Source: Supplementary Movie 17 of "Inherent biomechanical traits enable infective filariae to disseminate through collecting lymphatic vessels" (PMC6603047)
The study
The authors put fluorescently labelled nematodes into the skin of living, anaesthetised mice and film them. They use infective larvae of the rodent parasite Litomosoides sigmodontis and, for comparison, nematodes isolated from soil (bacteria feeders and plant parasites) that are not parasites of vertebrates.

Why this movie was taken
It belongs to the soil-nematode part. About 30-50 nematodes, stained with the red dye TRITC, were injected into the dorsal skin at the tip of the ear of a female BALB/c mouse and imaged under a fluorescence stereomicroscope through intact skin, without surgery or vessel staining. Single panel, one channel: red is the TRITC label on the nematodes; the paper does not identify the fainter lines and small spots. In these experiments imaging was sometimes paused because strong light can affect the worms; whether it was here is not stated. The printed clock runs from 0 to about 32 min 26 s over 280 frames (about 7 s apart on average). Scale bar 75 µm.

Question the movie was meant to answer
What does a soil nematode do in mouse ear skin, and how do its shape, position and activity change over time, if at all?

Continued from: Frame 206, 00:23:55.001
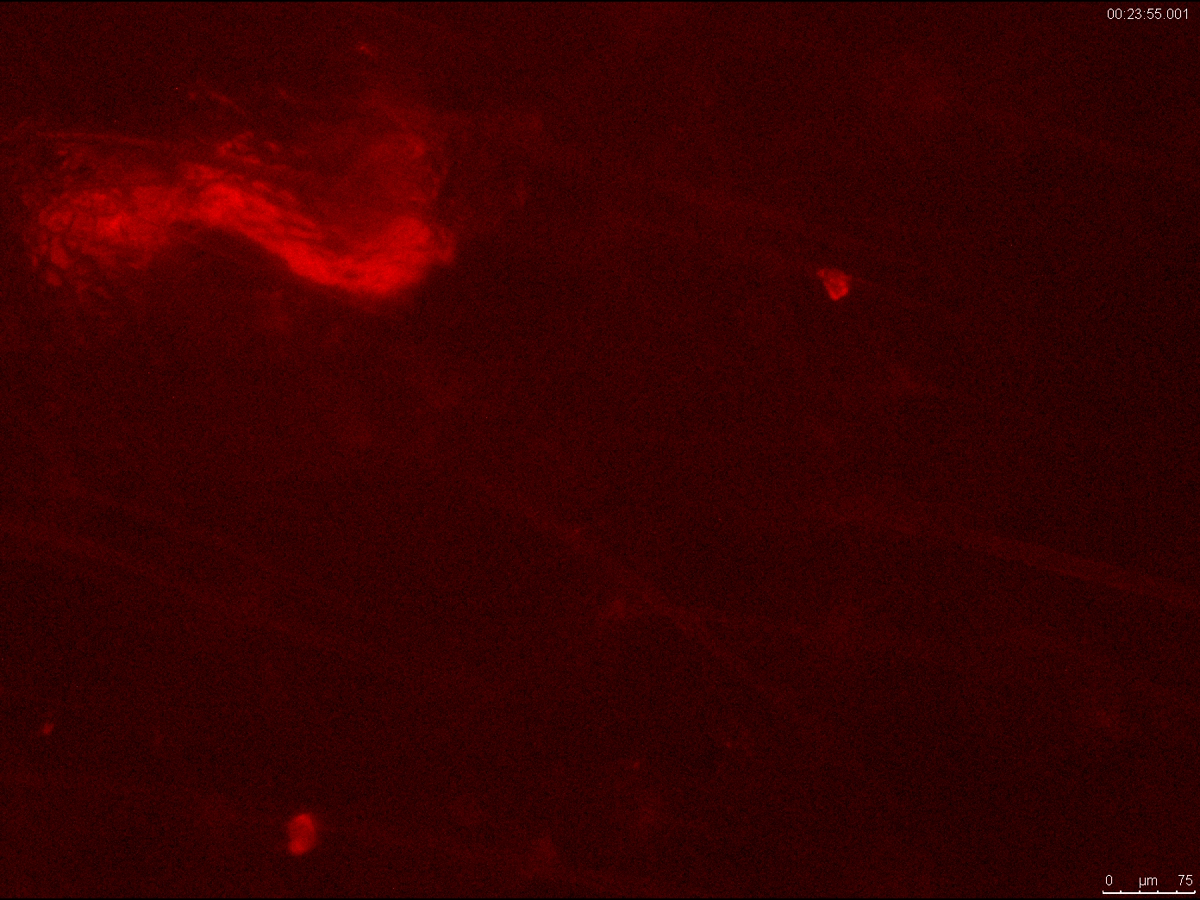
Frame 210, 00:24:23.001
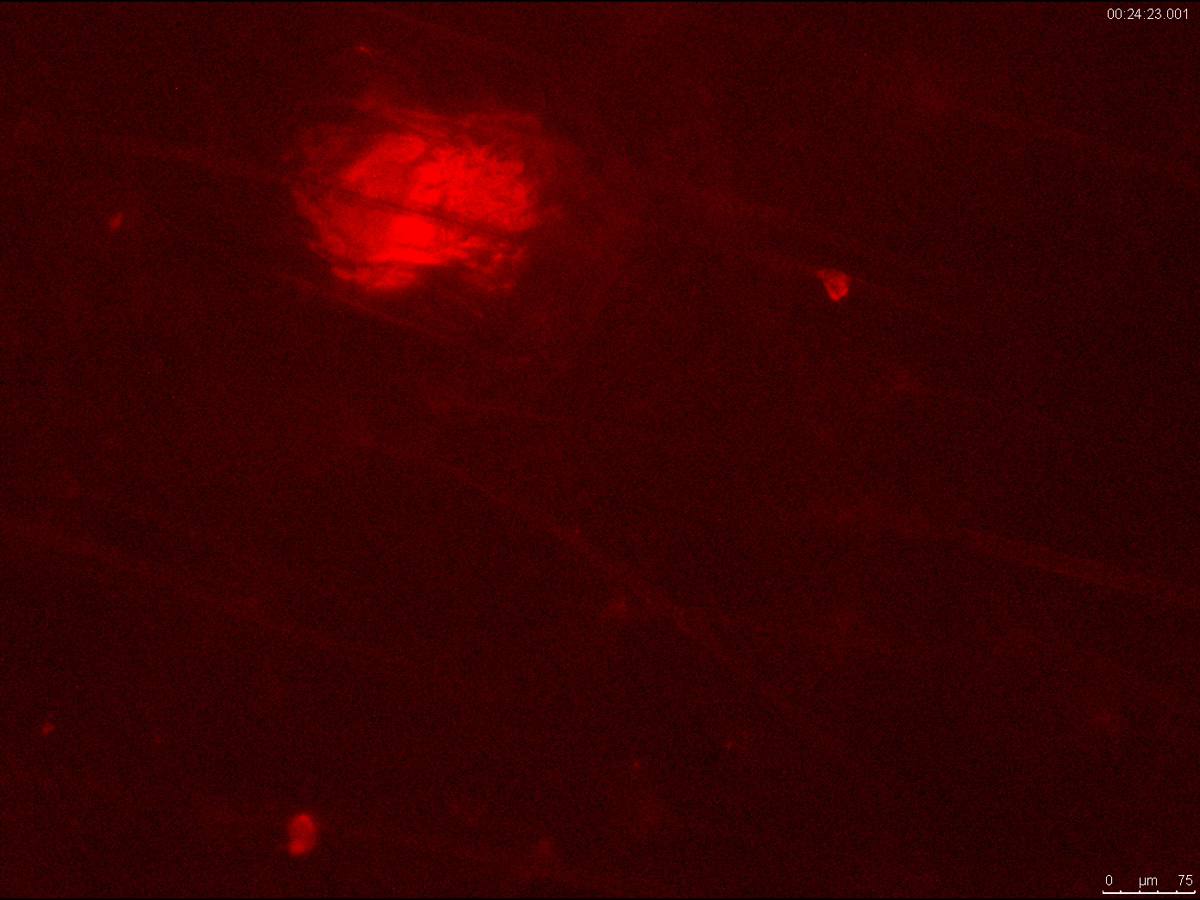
The worm gives up its advance and folds back into its old coil site, so the test set at 22:31 has the opposite answer: the front comes back instead of the rear being brought forward. By 24:02 the body is again a V at the forward site, but the arm that points back over the old site has lengthened by about 40 µm. Label still fills the forward ground at 24:09. By 24:16 the outermost limb has gone and a broad mass has formed at the old site, joined through a narrow waist to what is left of the V. By 24:23 the whole body lies coiled there. The forward edge thus retreats by about 175 µm in 14 s, and the centre moves about 150 µm in 21 s.

The new coil's outline overlaps the one at 19:22 by more than 80%. The gain of label at the old site makes sinking of the forward part a weaker explanation than refolding. The abandoned ground is dark except for a small spot that was there before the worm arrived, so its label was body or glare rather than leaked dye. Probably the end left at the old site kept its hold and the rest was drawn back to it, or the worm reversed into space it had already opened; the forward ground evidently did not hold it.

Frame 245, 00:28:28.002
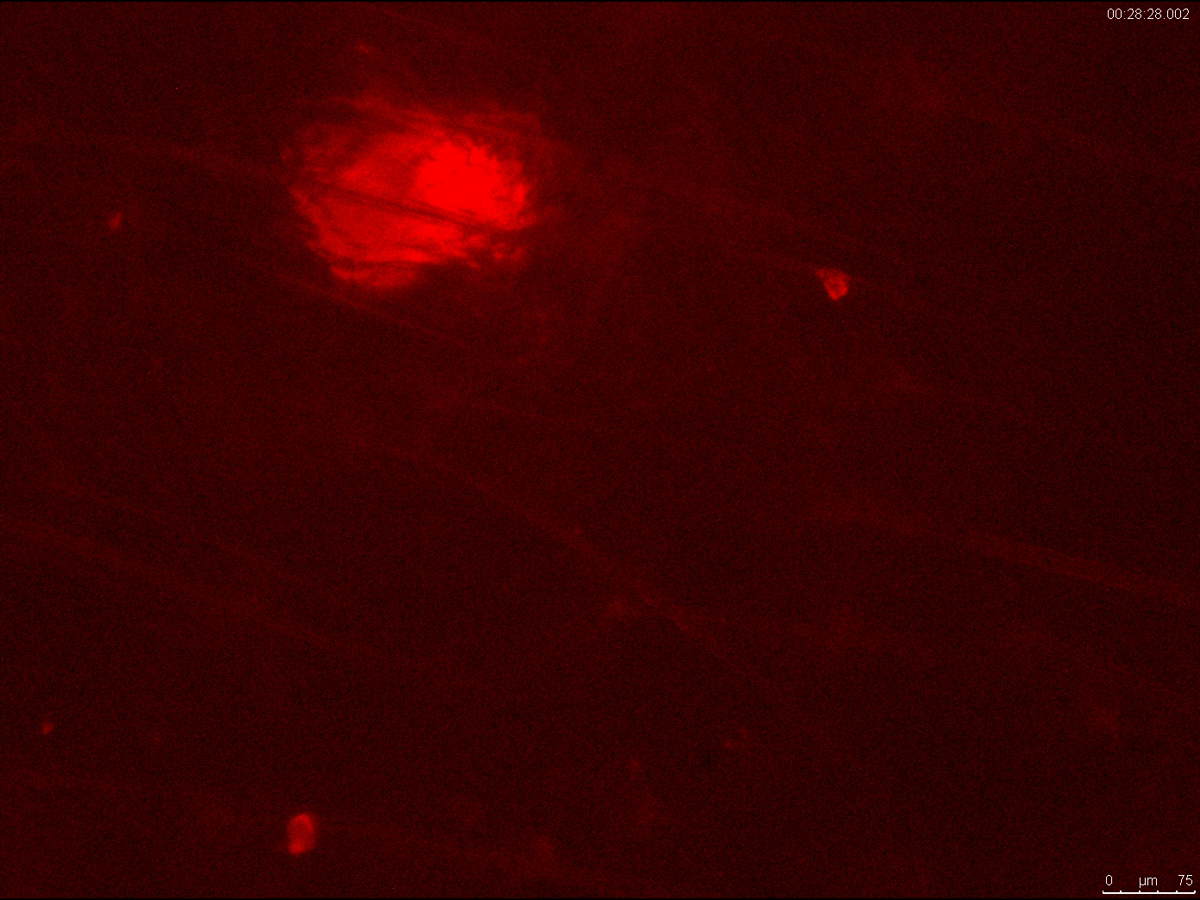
The worm stays in the coil site it returned to at 24:23 and spends the next four minutes folding and unfolding there, making no second attempt at the ground it had given up. The coil loosens a little by 25:05. By 25:47 a faint, tapered part reaches about 60-70 µm to one side, and by 26:22 it has gone. The body has then spread toward another side, where a limb reaches roughly 50 µm past the old edge. At 27:04 the limb and the brighter bulk flank a dark gap, probably an open loop. The limb fades by 27:46 as label gathers in the bulk, which fits refolding better than simple sinking, but it comes out again on the same side at 28:00-28:14 before being folded in.

By 28:28 the worm fills almost the outline it had at 24:23, with its densest folds at a different place. Its muscles still work, but each probe is taken back, probably because the surroundings offer a pocket to turn in and little grip beyond it. The same ragged edge texture returns each time, suggesting that fixed overlying tissue, or a pocket wall, partly sets this outline.

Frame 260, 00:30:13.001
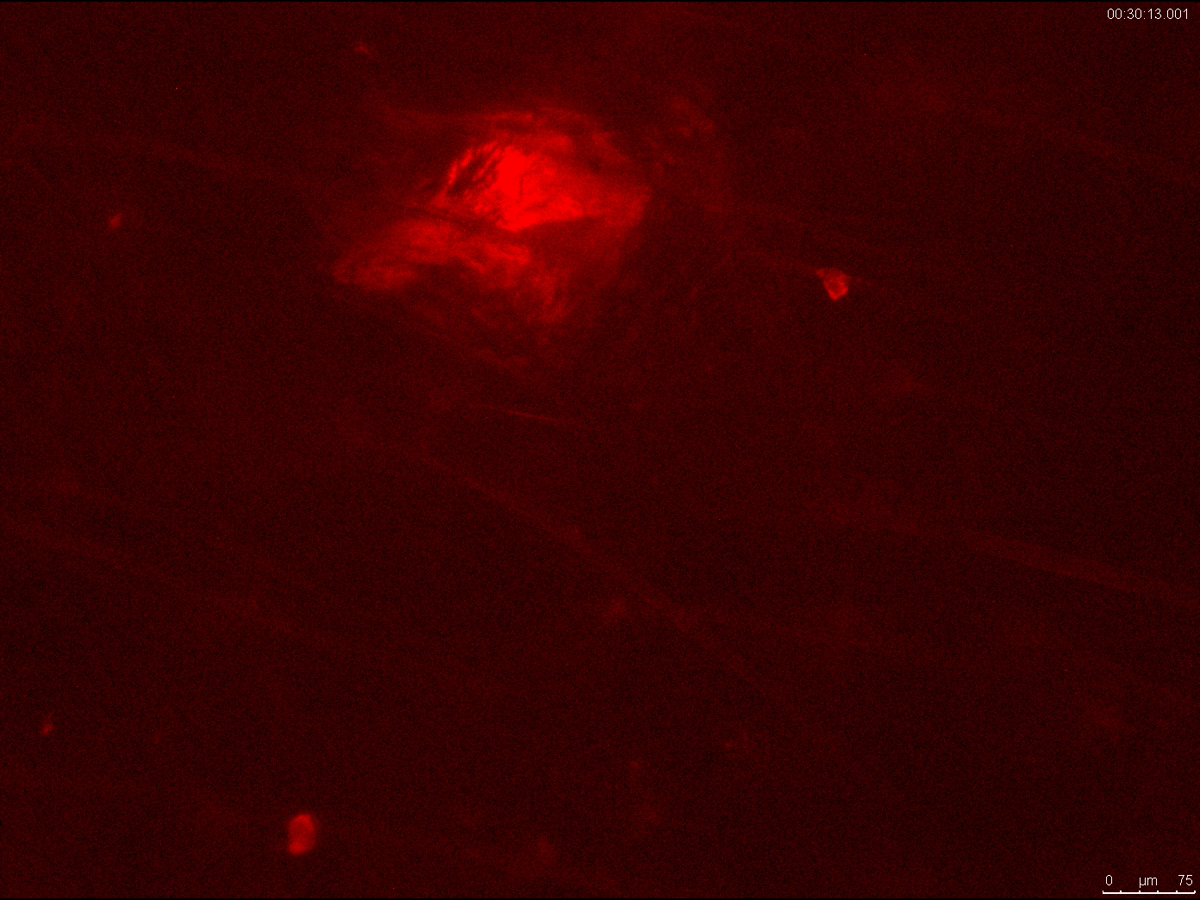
The worm probes beyond its pocket, takes the probe back, then shifts most of its body toward the probed side, so the four-minute stay at one site was not permanent trapping. At 29:03 it opens into a V, one arm reaching about 60 µm past the old edge, and the loss of saturation fits folds being separated. By 29:24 that arm has been folded in, and by 29:52 the densest label lies at the opposite side of the coil.

Within the next 21 s the bulk swings across to ground partly overlapping the earlier probe, while a dimmer limb trails back toward the old site, whose far side empties. The centre moves roughly 100 µm in that burst, but only about 75 µm over the whole interval.

The front may have found a hold and drawn the body over, although a coil unfolding sideways in loose matrix could look the same. The trailing limb shows that relocation is incomplete, while the muscles still generate strong bends after 30 min in skin.

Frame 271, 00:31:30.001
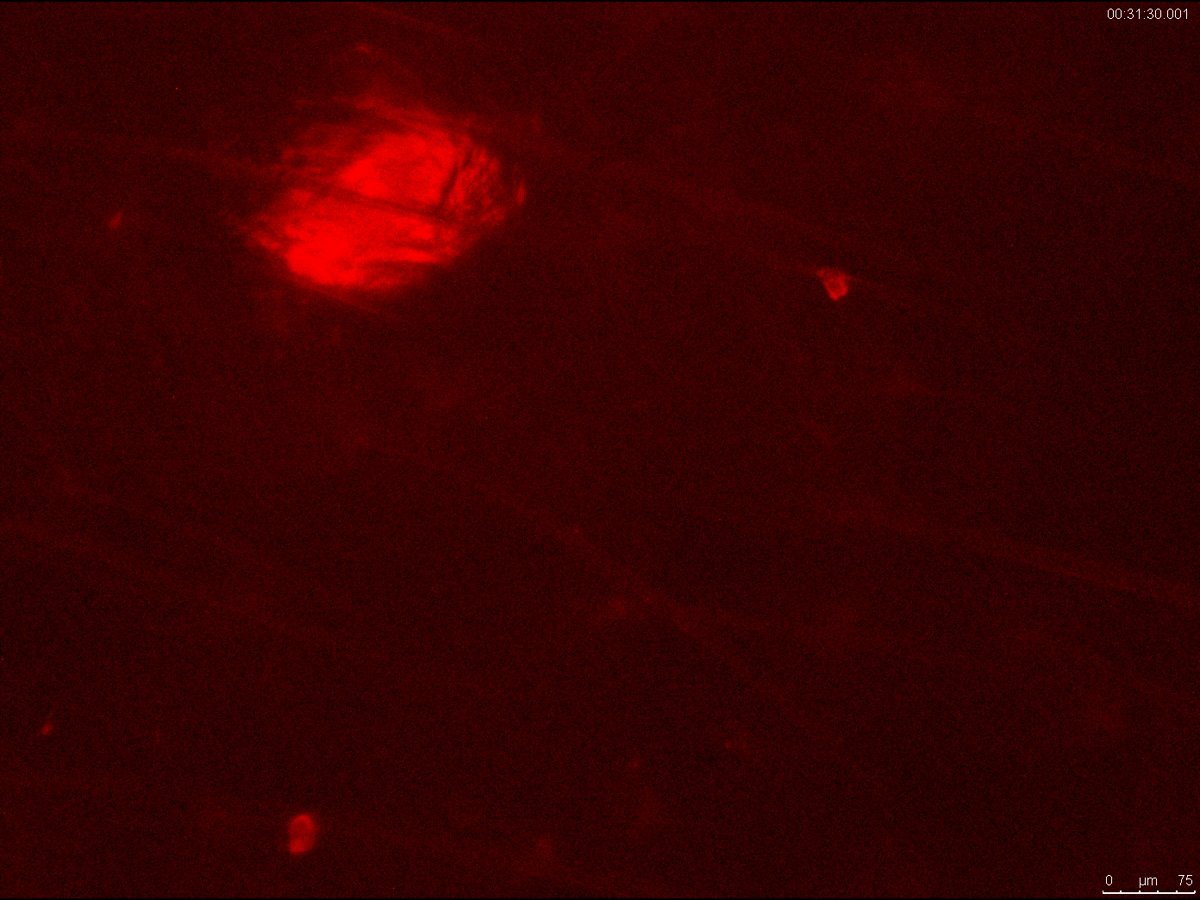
The worm probes one side of its coil, takes the probe back, then pours most of its body out on that same side, so the advance at 30:13 is not consolidated. The limb that trailed then is folded in by 30:27, is out again by 30:41 about 40 µm farther, and is gone within the next 7 s as label gathers in the bulk. That speed fits muscular bending. By 31:02 a broad, dim lobe opens beside the limb's former track, and by 31:16 label is shared between old and new ground. By 31:30 the worm is a saturated coil roughly 200 by 150 µm, the ground it left is nearly dark, and its centre has moved about 115 µm.

This corrects the last note: the trailing limb was not simply a rear waiting to follow, since the bulk moved to its side. The emptied site makes this relocation, but it is largely a return over the site where the worm lay coiled at 24:23 and 28:28, and such back-and-forth probably means weak grip in loose matrix. The dark line stays in place as the body passes, again favouring an overlying structure.

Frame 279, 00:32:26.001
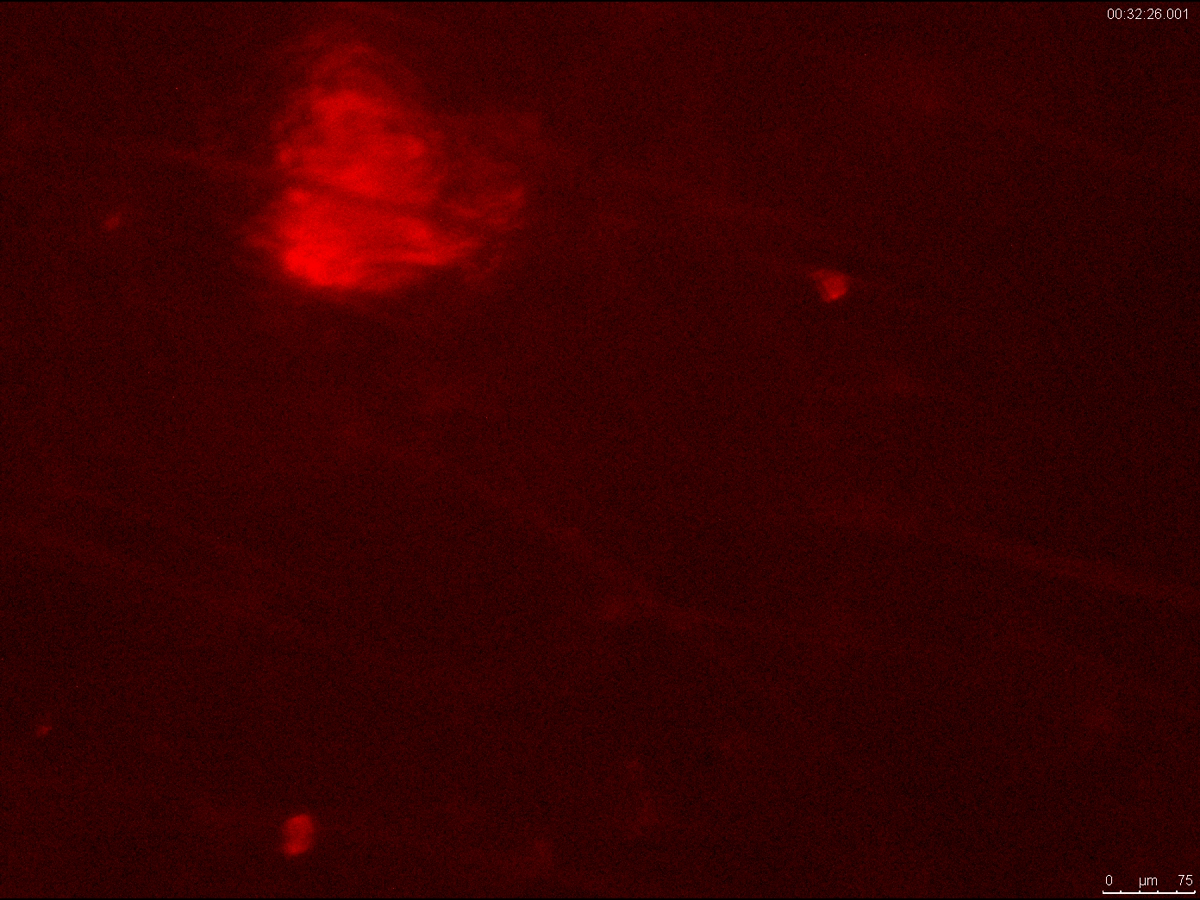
The worm ends the film still coiling and probing, and the burst at 31:30 did not start a journey. After holding its posture until about 31:37, it shifts its densest folds to one side of the coil by 31:51. By 32:05 it opens into a bright bulk and a dimmer part reaching about 45 µm past the old edge. That reach is taken back by 32:19, when the coil saturates again and a new lobe extends roughly 50 µm on another side. By 32:26 most of the label runs from the old bulk into this lobe, while the flank that had probed is dim.

The centre shifts only about 25 µm. The flank's edge returns to almost the same place after the probe, suggesting a pocket wall or fixed overlying tissue. Across 32 min, then, this worm's muscles keep generating strong bends, but it moves in short bursts that are often undone, probably because loose matrix gives it only intermittent grip. One worm cannot show whether parasites do better.

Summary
A nematode moves by contracting opposing longitudinal muscles against a pressurised body and elastic cuticle; bends become travel only where the surroundings resist sideways slip. This soil worm, probably one animal about 400 µm long, uncoiled and refolded from the first minute. Between about 4:19 and 6:32 it slid along its own curves, reversed through the same S-shaped path, then left that ground. One end led out of view by 8:24, but the body folded back into a coil by 11:26. Cycles of probing, withdrawal and short relocation followed, with a near standstill from about 15:59 to 17:16 and a shorter one near 20:04-20:46. From 21:56 it unfolded to one side, its leading end reaching about 110 µm beyond any ground used before, but between 24:02 and 24:23 it drew back and coiled at the site it had left. It stayed there for four minutes, left in one burst by 30:13 and was largely back by 31:30. At 32:26 it was still bending, roughly 210 µm from its start. The dermis, or an injection pocket, probably gave only intermittent grip. TRITC marks body position; muscle activity is inferred from shape.

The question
The movie answers clearly for this worm's shape and activity, and partly for its position. The worm keeps moving for 32 min and changes shape continually, with pauses: a compact mass at 00:00, an S at 5:08, a V at 14:14, a long curve at 23:55 and a folded mass at 32:26. Its position changes too, while small spots in the skin stay nearly fixed, but the net shift is only about half a body length and gains are often undone. Most of the net shift was complete by 11:26; after that the worm left its coil site several times and came back. Glare, unknown depth, excursions out of view and frames 7 s apart limit path and speed measurements. It cannot show what soil nematodes generally do, or whether parasites do better.

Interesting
First, the worm keeps returning to one coil site. Its outlines at 11:26, 19:22, 24:23 and 28:28 overlap by about 80% or more with one another or with the 24:23 coil, against a typical overlap of about 45% between moments after 11 min, despite excursions toward the field edge before 19:22 and to one side before 24:23. It may reuse an opened pocket that resists it less than intact matrix. The overlap is clear, the cause a guess; volumetric imaging of collagen by second-harmonic signal, with several worms, could reveal a cavity.

Second, between 5:08 and 6:32 its body slides back and forth while the middle bends stay nearly fixed. This suggests motor reversals guided by firm contacts; I am moderately confident, since faster strokes could fall between frames. Higher-speed imaging with a head marker, in gels of graded stiffness, could separate reversal from refolding.

Third, activity comes in bursts separated by pauses, the clearest near 16-17 min. Rest, confinement, skin temperature or excitation light could each contribute, and I cannot choose between them. C. elegans backs up and turns when it meets noxious heat (PMC3520762) and avoids mainly short-wavelength light (PMC7755287), but whether this worm responds alike is unknown. Comparing intermittent with continuous light, and skin with gel at soil and skin temperatures, would help. A later check of the same worm's movement would test for accumulating damage.

